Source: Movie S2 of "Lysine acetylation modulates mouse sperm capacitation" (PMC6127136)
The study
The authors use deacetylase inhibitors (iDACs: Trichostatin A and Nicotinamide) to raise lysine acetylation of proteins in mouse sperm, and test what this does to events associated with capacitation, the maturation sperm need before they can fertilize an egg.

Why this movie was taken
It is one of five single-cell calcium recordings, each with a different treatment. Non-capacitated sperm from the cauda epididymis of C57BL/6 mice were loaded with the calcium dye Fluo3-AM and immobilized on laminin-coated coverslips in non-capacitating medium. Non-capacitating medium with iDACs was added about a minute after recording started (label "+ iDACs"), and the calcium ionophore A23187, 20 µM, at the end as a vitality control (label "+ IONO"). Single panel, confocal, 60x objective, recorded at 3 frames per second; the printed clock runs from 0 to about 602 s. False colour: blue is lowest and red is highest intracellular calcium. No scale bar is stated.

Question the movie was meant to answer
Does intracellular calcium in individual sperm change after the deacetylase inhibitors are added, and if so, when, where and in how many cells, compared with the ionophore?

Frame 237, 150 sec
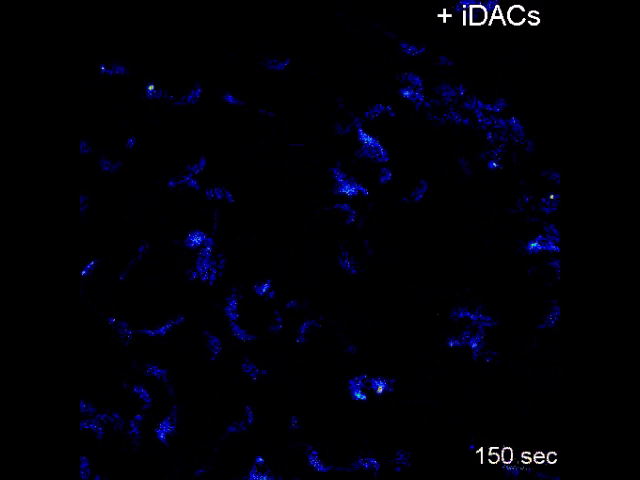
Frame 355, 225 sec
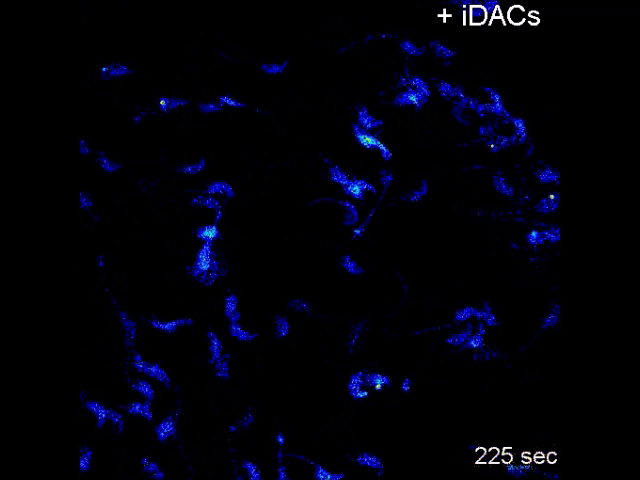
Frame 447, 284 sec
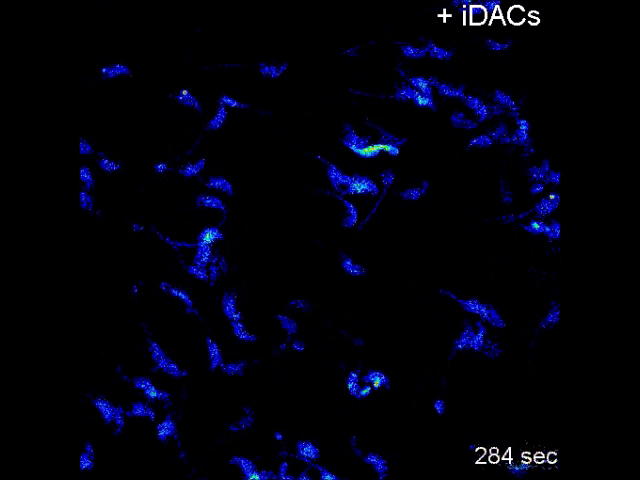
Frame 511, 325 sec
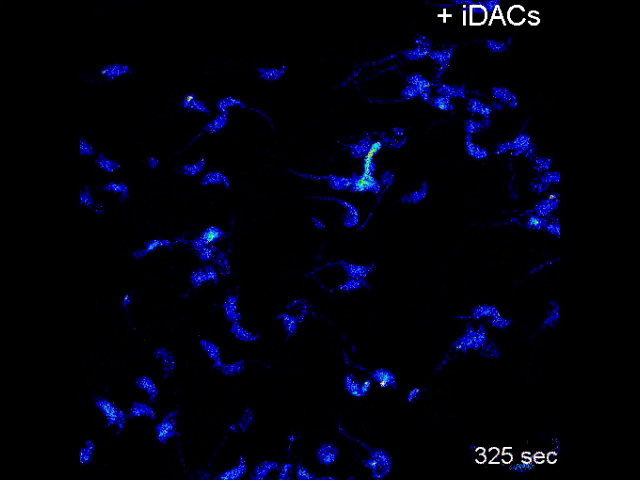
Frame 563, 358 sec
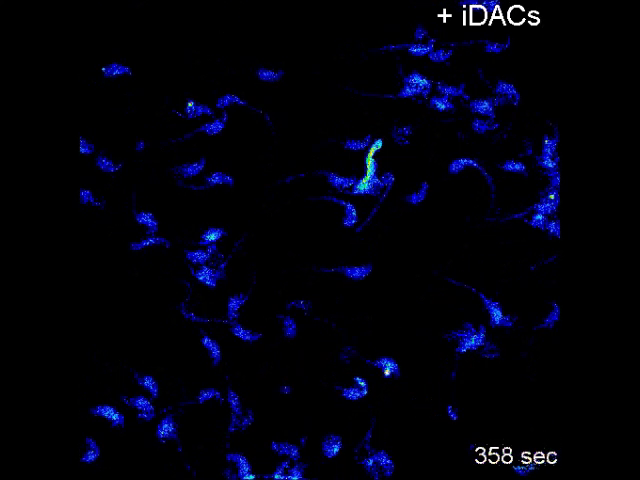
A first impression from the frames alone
Slow calcium climb shared by most sperm, starting about two minutes after the deacetylase inhibitors. Seen: heads stay near rest past the inhibitor label. They then brighten gradually and unevenly to a held plateau, about twofold in my notes, with no spike and no wave. Known: sperm are essentially transcriptionally silent. Inference: the lag fits slow build-up of modified proteins that then shift entry or extrusion (channels, PMCA, or PKA upstream of CatSper). A plateau without recovery looks more like a changed set point than a transient. The movie cannot identify the target.

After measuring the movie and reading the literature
Delayed calcium rise after deacetylase inhibitors is published
In one recording, 33 of 36 followed mouse sperm heads grow brighter with calcium dye, beginning about two minutes after deacetylase inhibitors are added, which is the result the authors already plot in their Figure 6; why there is a delay is untested.

First, what could not be tested. No reference channel controls focus, there is one field per treatment, and nothing here measures acetylation, solution delivery or the channel involved. Two focus tests, head texture and head footprint, were inconclusive: both change as heads brighten, in this movie and in the capacitating one.

Within those limits the observation holds. The inhibitor label appears at 55 s. Heads stay near rest, apart from a slight drift that began before the label, then climb. Of 36 heads that could be followed, 33 brighten by more than a quarter and 30 by more than half, with a median of 2.5-fold. The median lag from the label is 120 s to a 1.25-fold rise and 139 s to 1.5-fold. Choosing heads early or late does not matter; capping bright colours lowers the rise to 1.8-fold, so the fold is a display value. Followed heads hold their level to 470 s, with 1 of 30 falling, while the whole field drops about 15%.

In the vehicle movie only 2 of 7 heads exceed 1.25-fold and 2 fall, yet 6 of 6 respond to ionophore. Capacitating medium raises 25 of 28. With mibefradil 8 of 9 still rise, but less (median 1.8-fold; p=0.02 against this movie, p=0.07 against vehicle, with heads from single fields treated as independent). That is a partial reduction, not a block. The PKA-inhibitor movie gives only three tracks at one edge and cannot be scored.

The likeliest reading is a genuine calcium rise caused by the inhibitors, and it is the paper's own result. Figure 6a plots the same flat lag, climb from about 180-190 s, peak near 360 s and sag, and Figure 6c quantifies it. The authors assign it to CatSper with PKA upstream and suggest direct acetylation of CatSper, so the reader's mechanism overlaps theirs.

The remaining idea is that the lag is the time modified proteins need to accumulate. I first argued that capacitating medium has a similar lag. Measured from the label, it does not: it reaches 1.25-fold at 28 s, against 120 s here, although its main climb is also late (117 s against 158 s to twofold). Slow build-up is therefore possible but untested; drug entry or mixing would also do. The PMCA alternative is not excluded, although the authors' EGTA assay favours channel opening.

The nearest other paper I opened found fast CATSPER1-dependent head responses to BSA with a late second rise in 10 of 58 cells. A pig study links acetylation and calcium without CatSper. What is left as new is an onset distribution in one field: low interest.

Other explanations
1. Focus or settling: for, tails appear, head footprint grows 187 to 214 pixels, texture ratio falls; against, vehicle heads keep size and level and two fixed spots are steady. The texture and footprint changes also occur in S5, so they do not decide. About 12% as main cause, more as a contributor.
2. Mixing delay of the added medium: for, both S2 and S5 climb late; against, S5 has a response within 28 s median (1.25x) and S2 onset has no spatial gradient. Delivery was not measured. About 15% as a major part of the lag.
3. Reduced extrusion (PMCA) or a changed set point: not separable from entry by this movie; the authors' EGTA assay favours CatSper opening (Fig 7a). About 10%.
4. Display scaling: changes size (2.43x to 1.83x), does not create the rise. Below 3%.
5. Baseline drift or dye leak: a small drift is present before the label, 0.88x to 1.08x, but is too slow to give 2.5x. Below 5%.

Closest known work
PMC6127136 (source, opened): nearest; same movie, same rise with the same lag and the same PKA/CatSper inference. Left as new: only an onset distribution across heads.
PMC2775032 (opened): BSA on mouse sperm; 107 of 109 wild-type heads respond within 20 s, CATSPER1-dependent, and 10 of 58 have a second rise after more than 2 min; delayed rises also occur in some Catsper1-null sperm. Same: shared head rise plus a late phase. Differs: different agent, fast main response.
PMC10998788 (opened): YK 3-237 in pig sperm raises acetylation and calcium, reported as CatSper-independent; measured after 4 h, no live onset.
PMC13684769 (abstract in search only): acetylation enhances PKA-C activity in mouse sperm.
PMC6185779 (could not be opened).

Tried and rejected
Withdrawn: my earlier statement that capacitating medium shows a comparable lag; measured from the label its first rise is much earlier. Repeated or spliced frames: none. Laser or gain change: fixed spots steady. Selection of late-bright heads: early and late seeds agree. False-colour scaling as cause: rise survives capping. Spatial front: none. Focus tests by texture ratio and head footprint: inconclusive, because both change with signal in S5 too. sPKI movie: 3 edge tracks only. Not possible with this material: calcium-free medium, knock-outs, ratiometric dye, separate TSA and nicotinamide calcium recordings, a replicate field.

